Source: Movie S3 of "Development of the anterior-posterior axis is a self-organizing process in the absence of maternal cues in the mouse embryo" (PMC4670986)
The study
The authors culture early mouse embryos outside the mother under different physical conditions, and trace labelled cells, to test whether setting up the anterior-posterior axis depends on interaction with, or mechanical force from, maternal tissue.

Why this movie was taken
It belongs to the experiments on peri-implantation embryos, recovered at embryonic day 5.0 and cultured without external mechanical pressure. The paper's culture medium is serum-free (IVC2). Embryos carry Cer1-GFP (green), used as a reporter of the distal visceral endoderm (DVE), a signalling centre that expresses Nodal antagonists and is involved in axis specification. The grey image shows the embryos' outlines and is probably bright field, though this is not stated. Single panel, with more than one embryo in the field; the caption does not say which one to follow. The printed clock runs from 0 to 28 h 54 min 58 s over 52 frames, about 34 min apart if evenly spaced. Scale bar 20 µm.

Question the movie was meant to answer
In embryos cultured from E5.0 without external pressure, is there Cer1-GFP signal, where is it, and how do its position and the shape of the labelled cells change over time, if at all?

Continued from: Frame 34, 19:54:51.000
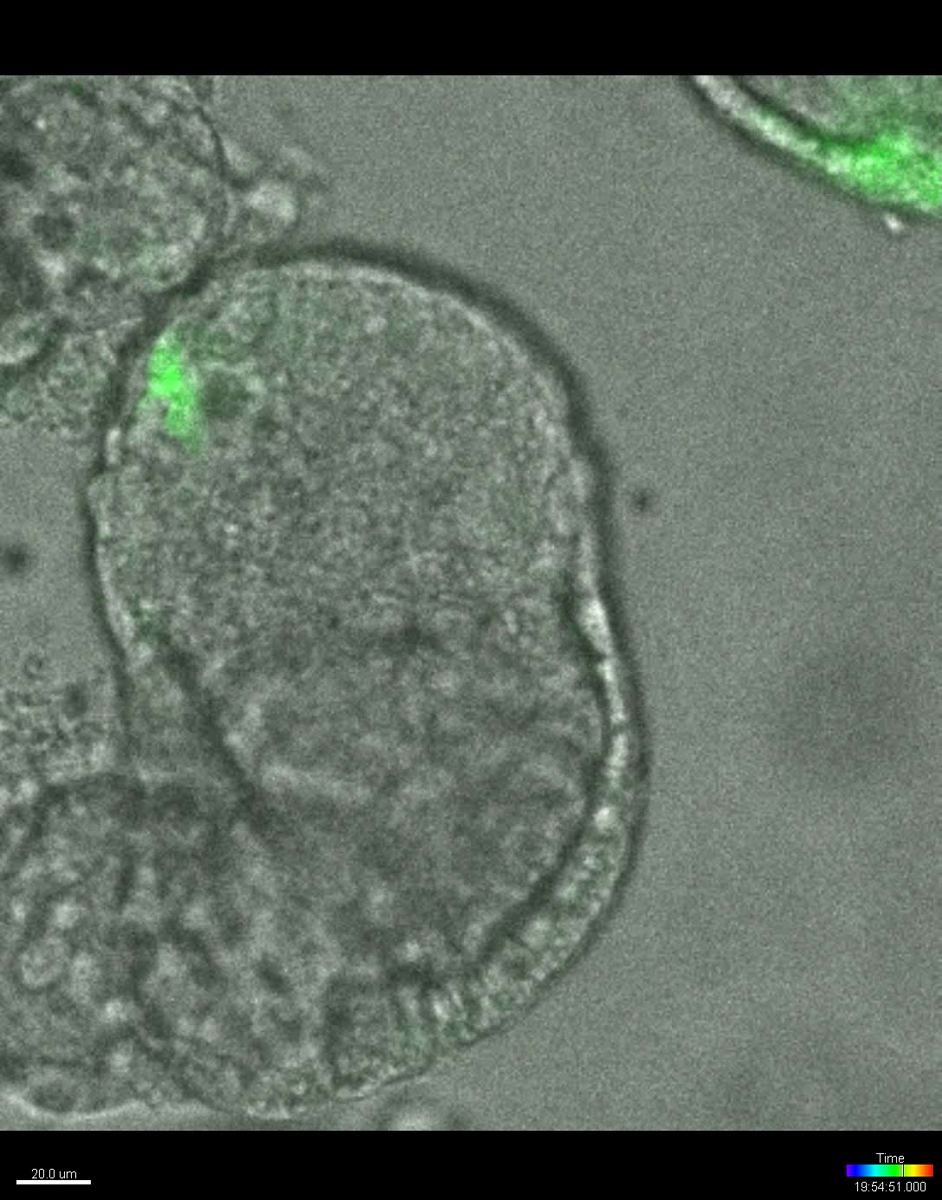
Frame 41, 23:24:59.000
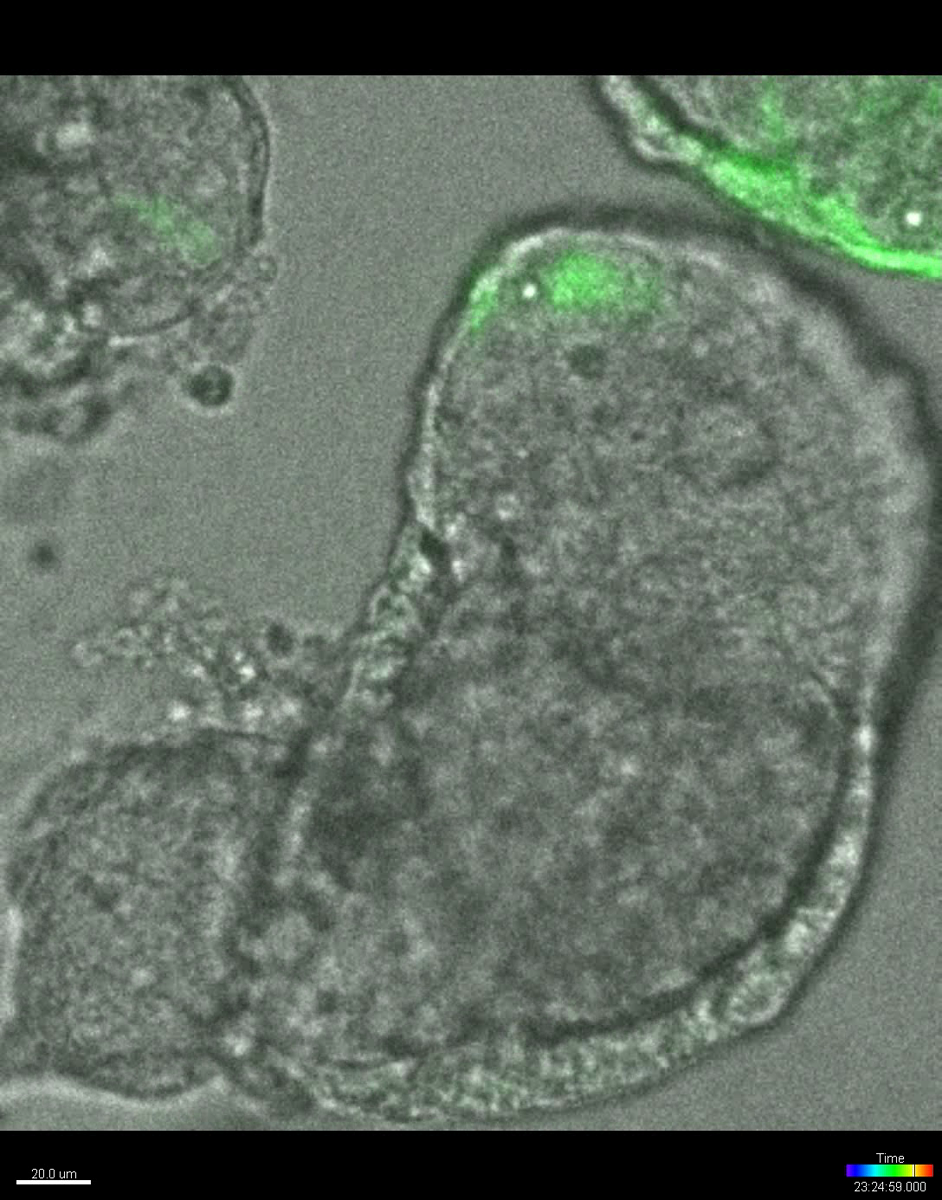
The lower embryo's Cer1-GFP cell on the flank is drawing out a thin process away from the tip while its body stays near the distal end. At 20.4 to 20.9 h the streak narrows into a fine line pointing toward the extraembryonic boundary; it then fades, reappears at 21.9 h as a bright spindle with a proximal tail, and is gone again half an hour later. GFP is too stable to come and go so fast, so the cell is passing in and out of the focal plane. Its shape resembles normal AVE cells, which send long projections proximally as they migrate (PMC2914637), but an oblique view of a flat cell could also look drawn out.

A softer patch nearer the tip, visible from 20.4 h, condenses into an oval by 23.4 h. It lies inside the outline, so it is probably VE on the near or far face seen through the epiblast. With a labelled stretch in the shoulder VE, it suggests a cluster of several cells, still without clear one-sided migration.

The cylinder reaches about 240 µm. Its VE remains thin over the epiblast and thick proximally, and the attached lobe is now set apart by a clear cleft, perhaps partly through turning.

The neighbour's VE is strongly labelled over a longer stretch, but more of it has entered view.

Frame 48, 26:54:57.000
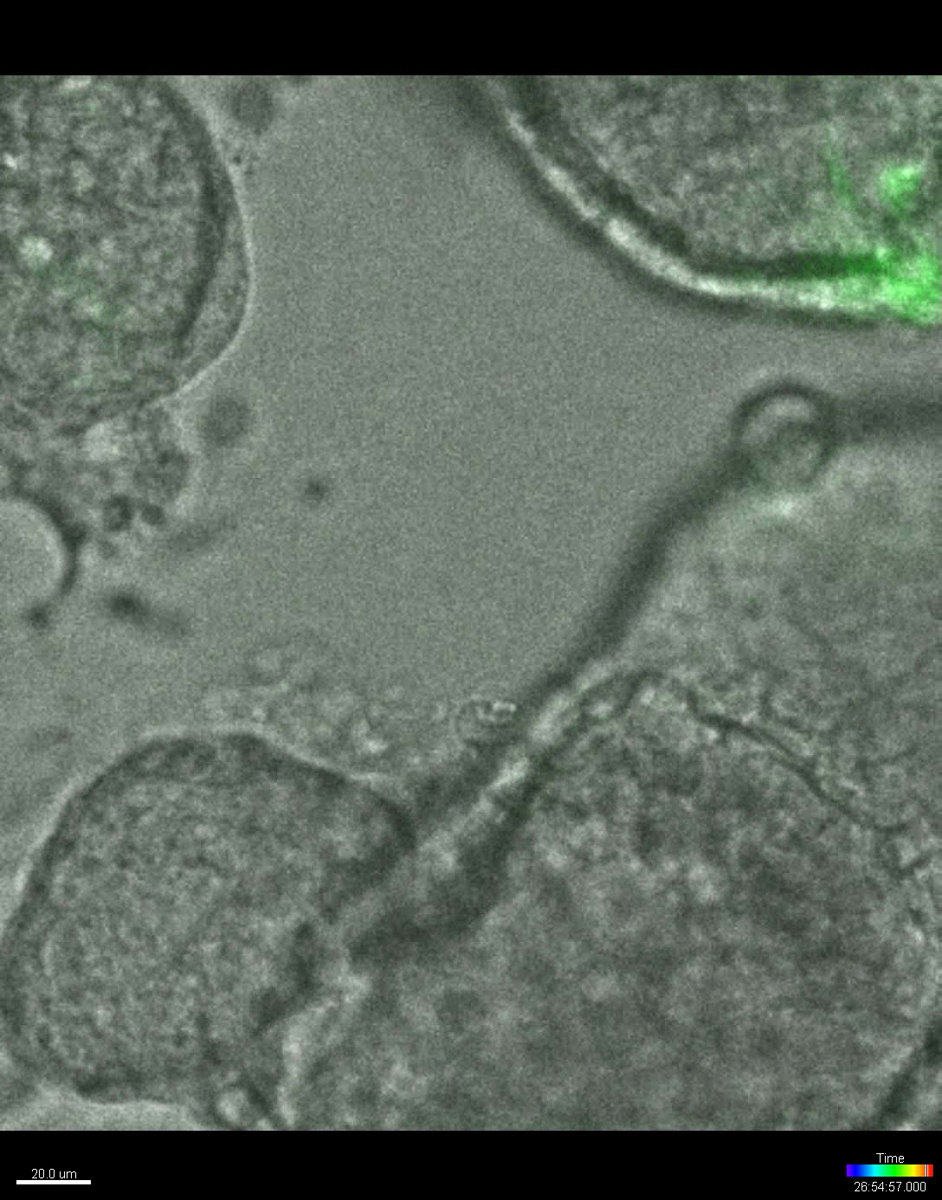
The lower embryo's Cer1-GFP cells change shape and appear to draw apart before leaving the imaged plane, so the later loss of signal does not mean the reporter switched off. A compact, angular cell is very bright in the shoulder VE at 23.9 and 24.4 h, almost vanishes at 24.9 h, and a spindle with a thin tail pointing away from the tip lies there at 25.4 h. Swings this quick are focus, not GFP turnover, so this may be the flank cell seen earlier coming back into the plane. Its separation from the second labelled patch grows from about 27 to 32 µm by 24.9 h, then to 47 µm by 25.4 h. Tapered shapes fit active DVE cells, and spreading could mark the onset of migration, but the embryo is tilting at the same time and the same cell may not be in plane throughout, so rotation may explain both. While the tip was upright, the bright cell lay only about 22 to 25 µm below it, no farther proximal than before.

From 26 h the distal tip lies largely out of view and focus. A round vesicle of about 25 µm swells on the shoulder, possibly a bleb or an extruded, dying cell. The epiblast–extraembryonic boundary remains sharp, so regional organisation holds.

The neighbour's Cer1-GFP borders a long unlabelled VE stretch, showing regionally restricted expression, though its own turning prevents calling this movement.

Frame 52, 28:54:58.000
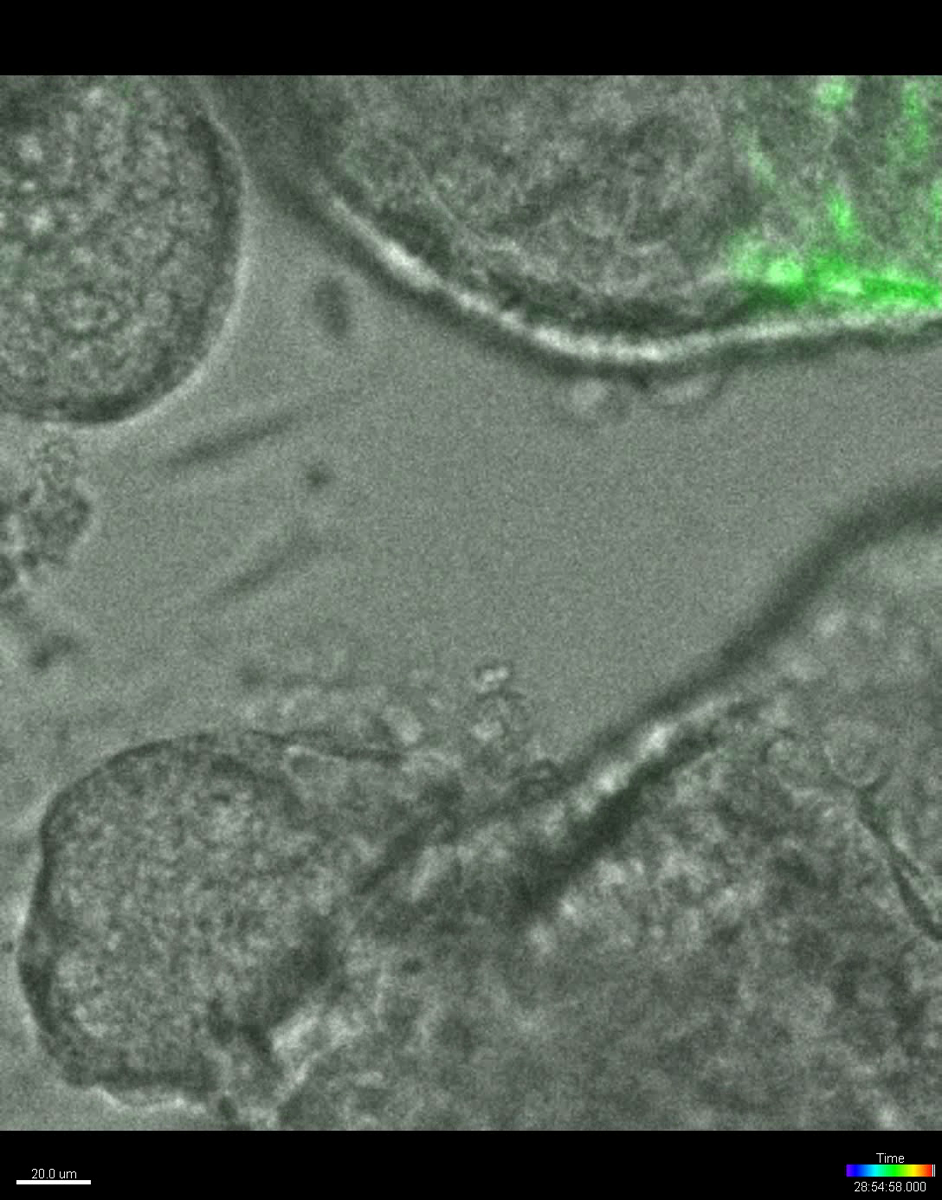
The neighbouring embryo keeps a regional Cer1-GFP population in its VE to the end, though whether those cells rearrange is unclear. From 27.4 to 28.4 h the signal is a broad patch with an upright, tapered arm. By 28.9 h it appears as a low row of cells, with separate labelled cells over the body. The labelled area doubles in that last half hour, too fast for new expression, so a shift in plane as the embryo turns and moves further into view probably reveals cells that were already labelled. Neighbour exchange or spreading of DVE cells could contribute, but directed migration remains unproven. The unlabelled VE beside them looks longer, partly for the same reason.

The vesicle lies against the neighbour's VE at 27.4 h and is gone by 27.9 h, probably detached or burst; low blebs then appear on that VE, suggesting local stress or shedding.

The lower embryo's distal VE stays outside the usable view, so its final DVE position is unknown. Overall, its earlier reporter rise supports Cer1 induction without external pressure, but the movie does not settle whether an anterior-posterior axis formed.

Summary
The visceral endoderm (VE) wraps the epiblast and extraembryonic ectoderm. In normal embryos, its distal cells become the DVE, secrete Nodal antagonists and move to one side. Here one embryo already expresses Cer1-GFP distally at 0 h. Its distal end bulges into a lobe by 7 h, and by 16 h the embryo seems to have slipped out of an outer covering, with its labelled end leading.

The lower embryo starts with almost no reporter. A faint trace shows on its distal VE at 5–6 h and is lost as it turns. It elongates from about 145 to 170 µm by 10.5 h, when a patch appears on its distal shoulder. This brightens into a compact cell by 14 h, which stays on the shoulder to 16 h while the cylinder grows to about 210 µm. No images cover 16 to 19.9 h. Afterwards the flank cell draws out a thin process away from the tip and comes in and out of focus, with a second patch nearer the tip, as the cylinder reaches about 240 µm. The tip leaves usable view from 26 h. A neighbour retains regional Cer1-GFP to 28.9 h. Drift, rolling and focus changes limit tracking throughout.

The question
The movie answers partly. Cer1-GFP is present without external pressure. The lower embryo gives the best evidence for onset in culture: almost no signal at 0 h, a trace at 5–6 h, then a roughly fivefold rise in one stretch of distal VE between 10.5 and 12 h. Rotation could have contributed to the first appearance, so onset is not dated exactly. The upper embryo was labelled at the start, so it shows persistence, with its labelled end kept through a large shape change.

Labelled cells change from compact before 16 h to drawn-out or tapered at 20–22 and 25.4 h, like protruding AVE cells in other work (PMC2914637). Their position stays near the tip, with no clear one-sided migration. Without embryo orientation or epiblast markers, DVE identity and axis formation remain unproven.

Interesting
1. Strong onset in the lower embryo comes as it lengthens to roughly 170 µm, close to the 180 µm reported for AVE induction (PMC4216468). Growth may carry distal VE away from inhibitory extraembryonic signals. Low confidence, from one embryo with a possible trace at a shorter length. Test by measuring length at onset in many embryos, with growth slowed or extraembryonic ectoderm removed.

2. One cell becomes far brighter than its neighbours by 14–16 h. Single-cell competence could seed the DVE, or the neighbours could lie out of focus. Moderate confidence in the contrast, low in the cause. Test with light-sheet imaging, a nuclear marker and Nodal/SMAD2 readouts.

3. VE becomes thin over epiblast and thick over extraembryonic ectoderm, clearest at 16–23.4 h, as in normal embryos (PMC4216468). The underlying tissue may instruct VE shape without uterine confinement. High confidence in the pattern except where the section is oblique; low in the cause. Test by recombining VE with either tissue, or by reducing BMP or Nodal signalling, and measuring cell height.

